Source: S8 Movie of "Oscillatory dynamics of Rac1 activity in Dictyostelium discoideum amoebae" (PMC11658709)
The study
The authors image the active, GTP-bound form of the small GTPase Rac1 and its effector DGAP1, an IQGAP-related protein, in living cells, and compare their distributions over time with a reaction-diffusion model.

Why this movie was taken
It is one example from the cells carrying both probes. An unstimulated vegetative AX2 cell co-expresses DPAKa(GBD)-DYFP, which binds Rac1-GTP, and mRFP-DGAP1. The two channels of the same cell are stacked: active Rac1 probe on top (magenta), DGAP1 below (green). The channel order comes from the matching figure; the colours are display colours and are not stated in the caption. Imaging is laser scanning confocal, a single section about 1 µm thick. The printed clock runs from 0 to 420.54 s over 327 frames, about 1.3 s apart. No scale bar is visible in the frames shown.

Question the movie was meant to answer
Where along the cell edge are active Rac1 and DGAP1 enriched, does this change over time, and how do the two distributions relate to each other?

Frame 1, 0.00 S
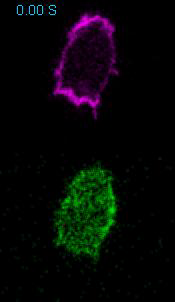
An unstimulated Dictyostelium amoeba has no external cue to orient it, so it must sort its cortex into protruding and quiet regions by itself. Rac1 is central to this choice. In earlier work, Rac1-GTP promoted actin polymerisation in protrusions through effectors such as the SCAR/WAVE–Arp2/3 pathway. It also binds DGAP1, which joins cortexillins in an actin-bundling complex. Cells lacking DGAP1 carry more active Rac1 and more F-actin, so DGAP1 is thought to sequester Rac1-GTP (PMC13299636). One GTPase thus serves two opposing cortical programmes, and the movie asks how they share the edge over time. The GBD probe reports Rac1-GTP available for binding, so Rac1 already held by DGAP1 may be under-reported.

At the start, the cell is elongated and Rac1 activity is bipolar: the probe is strongest at both ends and thinner along the flanks. One end is ruffled and bears a thin, filopodium-like spike, so active Rac1 is probably driving actin assembly there, although one frame cannot show whether it is advancing. DGAP1 is largely cytosolic but concentrates along one flank, where the Rac1-GTP probe is weakest, and shows no comparable enrichment at either end. The opposite flank lacks a DGAP1 rim and keeps an intermediate level of probe. The two distributions are therefore complementary mainly between the DGAP1 flank and the rest of the edge.

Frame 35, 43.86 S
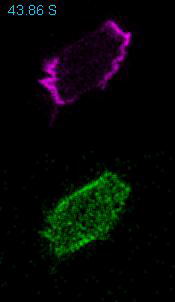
The cell turns its whole two-ended pattern by about 60° without an external cue, Rac1-rich ends and DGAP1-lined sides moving the same way around the edge and staying close to a quarter-turn apart. Active Rac1 first spread along the DGAP1-poor flank, joining both ends in one belt by about 14 s. From about 22 to 30 s, the belt broke as part of this flank lost the probe. DGAP1 built up there by 36 s, while Rac1-GTP spread into much of the flank DGAP1 first held. DGAP1 now lines two straight sides between broad, jagged Rac1-rich ends, one bearing a thin spike.

The cortex need not rotate bodily: gain at one border of each domain and loss at the other would carry the pattern around. Rac1 is probably being reactivated at the leading borders by GEFs while GAPs switch it off behind, and DGAP1 is probably recruited from the cytosol to stiffen the sides. In earlier work, Ras-GTP and PIP3 domains travelled along the Dictyostelium membrane as excitable waves even with actin polymerisation blocked (PMC6432713). Since the probe may miss DGAP1-bound Rac1, its loss at a flank need not mean Rac1 is inactive there.

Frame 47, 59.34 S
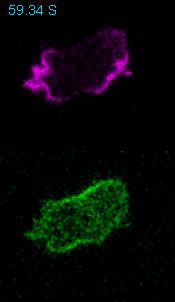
The cell keeps two opposing Rac1-rich ends but narrows the active zone within each, so polarity is being refined rather than reset. At the jagged end, Rac1-GTP gathers in the middle, which pushes out as a lobe mostly after 54 s. This supports the earlier inference that active Rac1 drives protrusion there, probably through Arp2/3-dependent actin assembly. DGAP1 fills the lobe without a bright rim, probably as cytosolic protein.

At the opposite end, the pointed corner fades in Rac1 probe from about 54 s, then rounds and pulls back by 59 s. DGAP1 now curves from the adjoining flank onto this corner, while Rac1-GTP strengthens lower on the same end, beside a small new projection. DGAP1 also edges into the weakening corner of the jagged end. Both DGAP1 gains lie on the trailing side of a Rac1 zone, so the paired domains keep turning in the same sense as before, at roughly 1.5° per second. The borders probably shift by local competition or Rac1 inactivation, but these two exchanges are too close in time to say whether DGAP1 displaces the probe or follows its loss.

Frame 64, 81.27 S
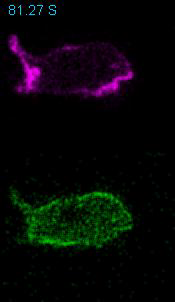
The cell turns one Rac1-rich end into a single long protrusion. The central lobe first splits into two branches. Active Rac1 then concentrates in one, which lengthens markedly between about 70 and 77 s, while the other shortens. Competition for actin regulators or membrane would explain one branch winning. By 81 s the narrow projection has swung sharply; probably it is weakly attached and bending, though part may have left the optical section. DGAP1 signal along it is weak and could be cytosolic.

At the opposite end, the small projection widens into a Rac1-lined lobe by 70 s. DGAP1 then extends around its shoulder toward the tip as probe signal there thins, so the active zone is again trimmed from its border. A small Rac1-GTP patch also emerges on the DGAP1-lined flank from about 70 s, and by 81 s it sits at a gap in DGAP1, supporting local exchange. Both signals persist near the tip, however, so exclusion is incomplete.

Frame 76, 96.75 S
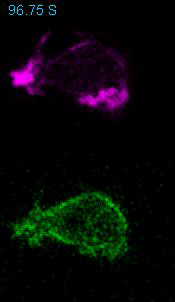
The cell shifts Rac1 activity between protrusions within the same end, so the branch that seemed to win at 81 s held its advantage only briefly. That projection thins, while the Rac1-GTP probe strengthens in the shorter opposite branch by about 86 s. The probe then gathers between them in a compact lobe that pushes outward after 92 s. The thin spike nearly disappears at 94 s but is visible again at 97 s, so part of it probably leaves the optical section.

Behind this end, the DGAP1-lined flanks draw together and make the cell teardrop-shaped, perhaps through cortexillin-linked cortical tension. At the other end, the Rac1-GTP band broadens from about 86 s into a wide, uneven lobe, probably ruffling. DGAP1 lies mainly along its inner border and more weakly within it, while also lining the former pointed tip as that rounds off. The small Rac1-GTP patch on the DGAP1-lined flank comes and goes without producing a protrusion, so local activation there is not sustained.

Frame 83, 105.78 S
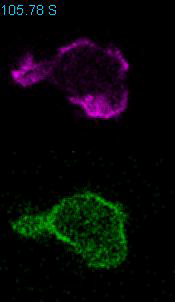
The cell is changing from a bipolar to a multipolar pattern, with Rac1 activity spreading to new sites as the old end weakens. The upper-flank Rac1-GTP patch, earlier judged unsustained, now persists and strengthens, and the edge there becomes angular. A second patch grows on the adjoining shoulder from about 99 s and bulges slightly by 103 s. DGAP1 is weaker along the first patch and brighter between the two, but at the shoulder it runs just inside the active zone, perhaps as older cortex not yet cleared.

The broad lobe rounds and pushes outward, its Rac1-GTP probe increasingly marking the outer rim. The inner DGAP1 border disappears by about 99 s and DGAP1 fills the lobe, probably as cytoplasm enters once that cortex disassembles.

At the opposite end, the intense probe fades to a weaker, patchier signal, the spike is gone, and DGAP1 concentrates at the narrowing neck, probably bracing it. Competition for a limited Rac1 or GEF pool could link this decline to the new patches, although timing alone cannot prove it.

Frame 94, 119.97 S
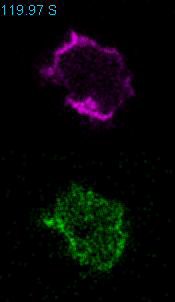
The cell converts its former active end into a retracting tail and commits Rac1 activity to the upper flank. The old lobe shrinks steadily to a small knob drawn against the cell body by 120 s, losing most of its Rac1-GTP probe but ending bright in DGAP1. Rear contraction, probably by myosin II, would explain this better than the simple bracing proposed earlier. DGAP1 need not power it: in dividing Dictyostelium, DGAP1 opposes the build-up of myosin II and cortexillin I in contractile cortex (PMC13299636). The neck drops from view at about 117 s, but probably leaves the section rather than severing, since the knob rejoins.

The upper-flank Rac1-GTP zone extends around the neck's base, nearly meets the shoulder patch, and pushes out a small pointed projection after about 117 s. DGAP1's rim there has already weakened by 107 s, while probe is still rising, and the remainder is largely gone by 120 s. The two therefore exchange in parallel, without a clear first step.

The lower lobe extends two Rac1-positive, filopodium-like spikes from about 108 s, gone from the section by 120 s. Its probe narrows to the underside while DGAP1 lines the adjoining side, again trimming the active zone.

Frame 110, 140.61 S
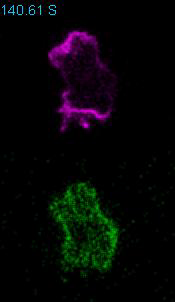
The cell resolves its multipolar state back into two opposing Rac1-rich ends, turning its long axis again. The retracting tail is fully absorbed by about 126 s, leaving DGAP1 bright along that flank, where Rac1-GTP probe overlaps it briefly before fading by about 134 s. On the opposite side, the shoulder patch and its weaker neighbour lose the probe by about 126 s. DGAP1 then lines this side more continuously as the body narrows, consistent with cortical stiffening where available Rac1-GTP is low. The multipolar phase was therefore transient.

At the upper end, Rac1-GTP gathers around two projections with a notch between them. The notch fills by 134 s, then the end spreads into a broad double lobe. A closing macropinocytic cup is possible, but no internalised vesicle is visible; merging ruffles are as likely. DGAP1 enters without a strong rim.

The lower Rac1 zone thins into a sharp, nearly straight band after 126 s, with a spike and a detached spot, probably a filopodium crossing the section. The band creeps outward only slightly. Fainter probe and some DGAP1 lie beyond it, so it may be a fold above a thinner protrusion rather than the true cell edge. Whether Rac1-GTP there fails to drive protrusion cannot be judged from this section.

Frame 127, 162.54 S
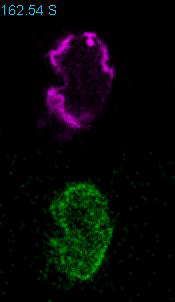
The cell keeps its two Rac1-rich ends but redraws their borders, pushing activity down one flank and clearing it from the lower corner beside the other end. From about 144 s, Rac1-GTP spreads from the upper end along the flank opposite the concave side. The waist there fills out as DGAP1 retreats to the lower part of that flank. DGAP1 then curves around the lower tip by 162 s, where the probe has faded.

The detached spot opens into a Rac1-rimmed ring containing DGAP1 by about 148 s and merges with the body by 159 s. It was therefore more likely a section through a small lobe than the filopodium proposed earlier. The straight band breaks up and the lower end advances, while its side spike thickens into a Rac1-rich lobe, perhaps a folded ruffle.

A Rac1-GTP spot appears beneath the upper edge at about 152 s and becomes stalked by 162 s. It may be an infolding or early macropinocytic cup, but no internalisation is visible.

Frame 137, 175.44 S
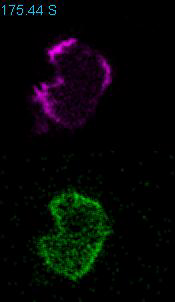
The cell splits its upper active zone in two by clearing Rac1-GTP probe from the edge between them, giving three separated active zones. The stalk beneath that edge is gone by 165 s, leaving a compact probe-bright spot inside the cell that persists to 173 s and is absent at 175 s. This now favours internalisation, as of a small macropinosome that then loses its Rac1-GTP, although it could have left the section and no lumen is resolved.

The cleared edge flattens and draws inward. DGAP1 gains there as the probe drops, mostly before about 167 s, and keeps building until about 174 s, after the probe has reached its low level. Recruitment therefore starts alongside the loss of available Rac1-GTP and continues beyond it, rather than waiting for the edge to clear.

The flank zone shifts away from this new DGAP1 border. At the lower end, the folded lobe opens into a jagged, advancing front as probe fades near the tip and DGAP1 extends around it. DGAP1 also rims the Rac1-rich upper corner, so separation remains incomplete.

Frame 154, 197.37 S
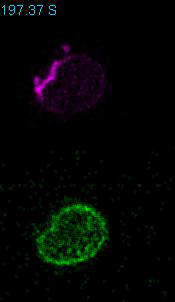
The cell collapses its three Rac1 zones into one, becoming monopolar and rounding up. Rac1-GTP probe first spreads into the concave waist by about 183 s, as DGAP1 there weakens, so this former quiet side becomes active. The upper corner then loses its probe between 183 and 190 s and retracts, which opens out the concavity. The opposite flank zone holds until about 190 s but is nearly gone by 195 s, a loss too quick for gradual border trimming alone.

This is more than redistribution. The cell's area in the section falls by about a quarter and the total probe signal roughly halves, while DGAP1 closes into a nearly continuous rim over both former zones. A cell-wide drop in available Rac1-GTP, with cortical tension rounding the cell, would fit. Local GAP inactivation or membrane rising out of the thin section could also contribute. Competition for a limited GEF or Rac1 pool would predict that the survivor gains, but that edge shows no clear advance and remains comparatively poor in DGAP1.

A lower knob carrying both signals is drawn in by about 190 s. The separate Rac1-GTP spot at 197 s is probably a projection crossing the section.

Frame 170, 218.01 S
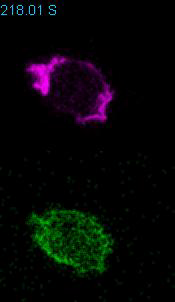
The cell breaks its brief monopolar state by activating Rac1 opposite the surviving zone, restoring a bipolar axis with no visible external cue. The new site lies in cortex that DGAP1 had lined. DGAP1's rim loosens first, to about half by 203 s, while Rac1-GTP probe is still faint; probe is diffuse at 204 s and a sharp band by 208 s. DGAP1 release may therefore open this cortex, although the probe would also under-report Rac1 that DGAP1 still held. Positive feedback through GEFs and actin would explain the rapid sharpening. The band becomes an angular, modestly protruding edge by 218 s, while weaker probe spreads up the adjoining flank.

The old zone simultaneously thickens into a lobed, probe-rich mass that pushes outward, probably a folded ruffle. DGAP1 extends into its projecting corner without a strong rim. Because both zones strengthen together as total probe recovers, strict competition for a fixed active-Rac1 pool looks less likely. DGAP1 withdraws from its nearly continuous rim, remaining clearest on the lower flank between the two ends, where probe is weak.

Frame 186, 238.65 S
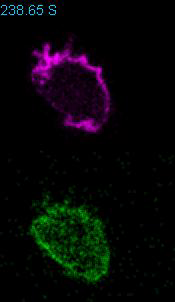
The cell slides Rac1 activity from the old lobe onto its upper edge and joins it to the opposite end, so the active zone becomes one long belt facing a single DGAP1-rich flank. The lobe first opens into two folds, supporting the earlier ruffle reading. The lower fold extends a spike by 228 s, then its Rac1-GTP probe breaks into spots and is nearly gone by 239 s. DGAP1 then lines this rounded corner continuously with the flank. The spots could be remnants of a macropinocytic cup, but no vesicle is resolved.

Meanwhile, the upper edge grows two filopodium-like spikes from about 224 s, and weak probe along the adjoining flank strengthens into a sharp, angular band, suggesting spreading GEF activation. The lower end loses its side folds but keeps a bright Rac1-GTP band underneath. DGAP1 also brightens at this tip by 239 s, so exclusion is incomplete; the band may be about to be trimmed.

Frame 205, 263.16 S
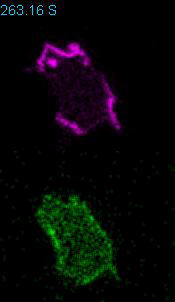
The cell breaks its long Rac1 belt into three separate active zones, so the single-belt pattern was brief. Rac1-GTP probe clears first from the upper shoulder, by about 250 s, and later thins between the flank and lower tip. DGAP1 lines both gaps more clearly by 263 s. At the shoulder it already begins to rise at about 245 s, while the probe is still strong, so recruitment does not simply wait for available Rac1-GTP to fall.

The surviving flank zone extends a Rac1-positive projection between about 250 and 255 s. It then swings toward the lower end, probably bending while poorly anchored. DGAP1 signal inside it is weak.

The lower band is not eliminated but slides toward the old DGAP1 flank. DGAP1 there retreats to a concave waist, where it brightens, consistent with cortical tension drawing the side inward. Taken together, the turning seen since the start stalls: the two-ended Rac1 pattern had gone nearly nine-tenths of a full turn by about 250 s, with DGAP1 close to a quarter-turn away, but its axis now hardly moves.

At the upper end, spikes shorten into an angular edge while diffuse probe condenses into a bright spot just beneath it. This could be an infolding ruffle or early macropinosome, but no lumen or internalisation is resolved.

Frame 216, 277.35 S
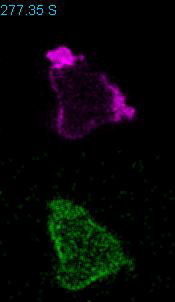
The cell concentrates Rac1 activity at two of its three zones, becoming triangular as the lower zone weakens. At the upper end, Rac1-GTP probe leaves the outer corner and by about 271 s gathers in a compact knob bearing a short spike. The knob then becomes almost uniformly probe-bright, probably a tightly folded ruffle in which much of the section is membrane. DGAP1 fills it without a strong outer rim. The spot beneath the old edge fades in place by 268 s, so internalisation remains unsupported.

The flank projection shortens by 268 s, but its base thickens and pushes out as a jagged lobe after about 272 s. The active zone therefore survives its first projection, perhaps sustained by GEF–actin feedback.

The lower band curves around the tip, then dims and thins after 271 s. DGAP1 strengthens along both edges flanking the growing lobe and around this tip, consistent with stabilising the sides. Weak probe nevertheless spreads up the DGAP1-lined concave flank, so the two can share cortex when Rac1-GTP signal is low.

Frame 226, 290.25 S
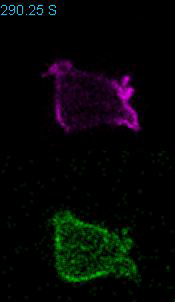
The cell hands its dominant Rac1 activity to the flank lobe as the upper knob declines. The knob opens into a Rac1-GTP-rimmed loop with a dimmer interior by about 281 s, supporting the folded-ruffle reading. It then draws out a long spike by 288 s while its own probe fades. The spike is nearly gone by 290 s, having retracted or left the section.

The flank lobe first extends one projection, then divides into two from about 286 s: a budding upper branch and a lower projection that widens, with probe along its rim. DGAP1 fills both without a strong rim, probably as cytosolic protein. Local feedback at separate actin-rich sites could split the front this way.

DGAP1 strengthens along the upper edge between knob and lobe and remains bright underneath, where probe is weak, consistent with bracing the front's sides. Yet Rac1-GTP strengthens along the opposite DGAP1-lined flank, now straightened, about threefold on its lower part by 290 s, without protruding. Their overlap there is sustained, not merely brief border exchange.

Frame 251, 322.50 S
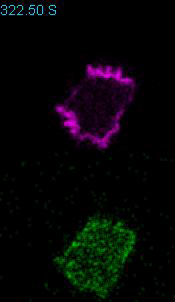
The cell abandons its side front and rebuilds Rac1 activity at its upper and lower ends, turning its long axis through a rounded intermediate. The upper branch of the flank lobe extends by 295 s, then shortens by 301 s as Rac1-GTP probe spreads along the upper edge. By 307 s the old front has flattened and the cell is oval, so neither branch produces lasting advance. The section area shrinks by about a quarter and total probe by roughly a third, so the cell again rounds as Rac1 activity falls overall, as it did near 200 s.

The probe on the opposite DGAP1-lined flank also falls by about half by 305 s, then sharpens on its lower part from about 312 s, where DGAP1 still forms a rim. That rim is weak by 317 s, and a second active zone pushes out a lower tip. The earlier overlap may have left Rac1 primed for renewed feedback, although the dip between makes this uncertain.

By 322 s, the upper and lower-flank zones are jagged with short, probe-rich projections, probably actin microspikes or folded ruffles. DGAP1 is clearest on the two sides between them, including the former front, which it lines as the probe there thins, again consistent with lateral stabilisation.

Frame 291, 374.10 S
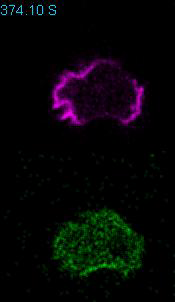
The cell turns its axis again, from upper–lower to side-to-side, by clearing and sliding Rac1 zones rather than rotating them together. The lower tip loses Rac1-GTP probe and retracts by 339 s, leaving separate active zones on the two flanks. The upper zone consolidates its microspikes into a smooth band, with a long spike visible at about 332 s. From 348 s its activity extends down the shoulder and joins the jagged flank front, while the old top edge fades, probably through local GEF feedback on one side and GAP inactivation on the other.

DGAP1 strengthens on the two sides between the new ends. On the underside it rises between about 330 and 343 s, as the probe there falls, so the two exchange together. DGAP1 then weakens at about 351–356 s while probe briefly returns, and recovers as probe fades again. This reversible exchange at one site supports a close, local coupling. The edge is concave by 374 s, consistent with cortical tension, although spreading ends could also bend it. Between about 335 and 355 s, while probe is broadly spread, the two distributions are least complementary around the whole edge, and a lower-corner knob carries both signals at 365 s, so exclusion remains incomplete.

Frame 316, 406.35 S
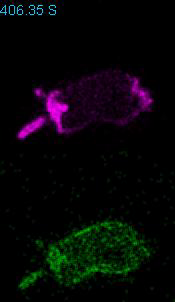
The cell narrows its side front to a compact, folded end, reversing the recent spread of Rac1 activity over the shoulder. Rac1-GTP probe leaves the top edge first, by about 390 s, then the shoulder between about 387 and 396 s. DGAP1 begins to rise on the top edge at about 382–384 s, slightly before the last probe goes, increases on the shoulder as probe falls, and forms a sharp band by 406 s, while the body lengthens. DGAP1 competing for Rac1-GTP or local GAP inactivation would both fit.

Within the surviving front, two projections first frame a deepening notch. The upper one retracts by 396 s, and the folded edge then thickens into a probe-rich knob pointing inward. This could be a ruffle folding in or an early macropinocytic cup, but no vesicle separates. A rod bright in Rac1-GTP probe appears outside the front by 396 s and lengthens, probably a protrusion joined to the cell outside the section. DGAP1 is also present in the rod and fold, perhaps as cytosolic protein, so exclusion remains incomplete.

The opposite Rac1 zone broadens, then becomes jagged as its lower corner fades by 406 s.

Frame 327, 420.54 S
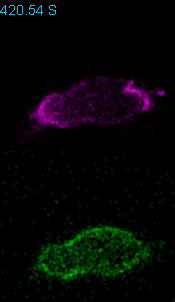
The cell unfolds its compact side front into a smooth, rounded lobe, ending the movie bipolar as it began, after several changes of axis. The rod joins the front by about 409 s, supporting the earlier idea of a protrusion attached outside the section. It then shortens and fades to stubs by 418 s, having retracted or left the section.

The inward knob disperses between about 415 and 418 s without a separated vesicle, which favours a ruffle reopening over completed macropinocytosis. As it does, the front rounds out, and Rac1-GTP probe becomes a weaker rim with diffuse signal inside, probably sloping membrane or released probe. The lobe's tip shows no clear advance over these last seconds, so the cell is reshaping this end rather than visibly extending it as the probe falls.

The opposite Rac1 zone folds into a notched edge and extends a spike by 418–420 s. The two-ended axis has hardly turned since about 370 s, unlike its steady turning over the first 250 s. DGAP1 remains clearest along the sides, consistent with lateral stabilisation, but weak probe shares the underside near the lobe. Separation is thus strong between dominant domains, never absolute.

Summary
An unstimulated Dictyostelium cell keeps its cortex divided into Rac1-GTP-rich ends and DGAP1-rich sides, and for the first 250 s this pattern travels around the edge. In earlier work, Rac1-GTP promoted actin-driven protrusion, while DGAP1 bound and probably sequestered it and joined cortexillins in quiet cortex (PMC13299636). The two-ended pattern turned steadily in one sense at about 1.4° per second, nearly nine-tenths of a full turn, with the DGAP1 axis close to a quarter-turn from the Rac1 axis. On the way it passed through a multipolar state (106 s), drew in its former active end as a tail (by 126 s), split into three zones (175 s), collapsed to one as the cell rounded (197 s) and regained a second (208–218 s). The turning stalled after about 250 s. A long belt (239 s) broke into three zones (263 s), and the cell became triangular (277 s), then rounded again (about 307 s). An upper–lower axis (322 s) gave way to a side-to-side axis that stayed almost fixed from about 370 to 420 s. Domains moved by local gain, trimming and loss, probably through GEF feedback, GAP inactivation and DGAP1 exchange with cytosol.

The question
Clearly for where and when; only partly for cause. Active Rac1 is enriched at ends, lobes, ruffles and spikes, and DGAP1 along the sides and retracting or concave edges. Both change within seconds to tens of seconds, and until about 250 s they travel together, out of phase. They are largely complementary, most clearly near 197 s (edge rank correlation about −0.9) and at 59–81 s (−0.8). Separation is incomplete: complementarity is weak at the start, when DGAP1 lines only one flank, and nearly absent at 335–355 s; at 277–290 s growing Rac1 probe shares a DGAP1-lined flank. The probe may miss DGAP1-bound Rac1, exaggerating exclusion. This is one cell in one thin section.

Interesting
1. Exchange may be ordered, with DGAP1 leaving first. Averaged over many edge crossings, DGAP1 fell about 5 s before Rac1 probe rose, as at the new site near 203 s. When probe fell, DGAP1 rose within about 2 s on average, sometimes beginning earlier (245 s, 382 s). DGAP1 release could open cortex to Rac1 feedback. Confidence is low to moderate: crossings in one cell are not independent, and the lag vanished when a thinner edge band was averaged. Test in many cells, with DGAP1 mutants that cannot bind Rac1 and local optogenetic Rac1 activation.

2. A DGAP1-lined flank gained Rac1 probe from about 277 s, lost about half by 305 s, then sharpened into an active zone near 312 s. Shared cortex could be primed for reactivation. Confidence is low, as this is one event with a dip between. Test whether overlap predicts later activation.

3. Rac1 activity and cell spread collapsed together twice, near 200 and 307 s. Section area fell by about a quarter and total probe by up to half, and both recovered within tens of seconds. A cell-wide Rac1 cycle could drive spreading and rounding, or rounding could lift active membrane out of the section. Confidence is moderate for the pattern, low for cause. Test with volumetric imaging of probe, membrane and F-actin.

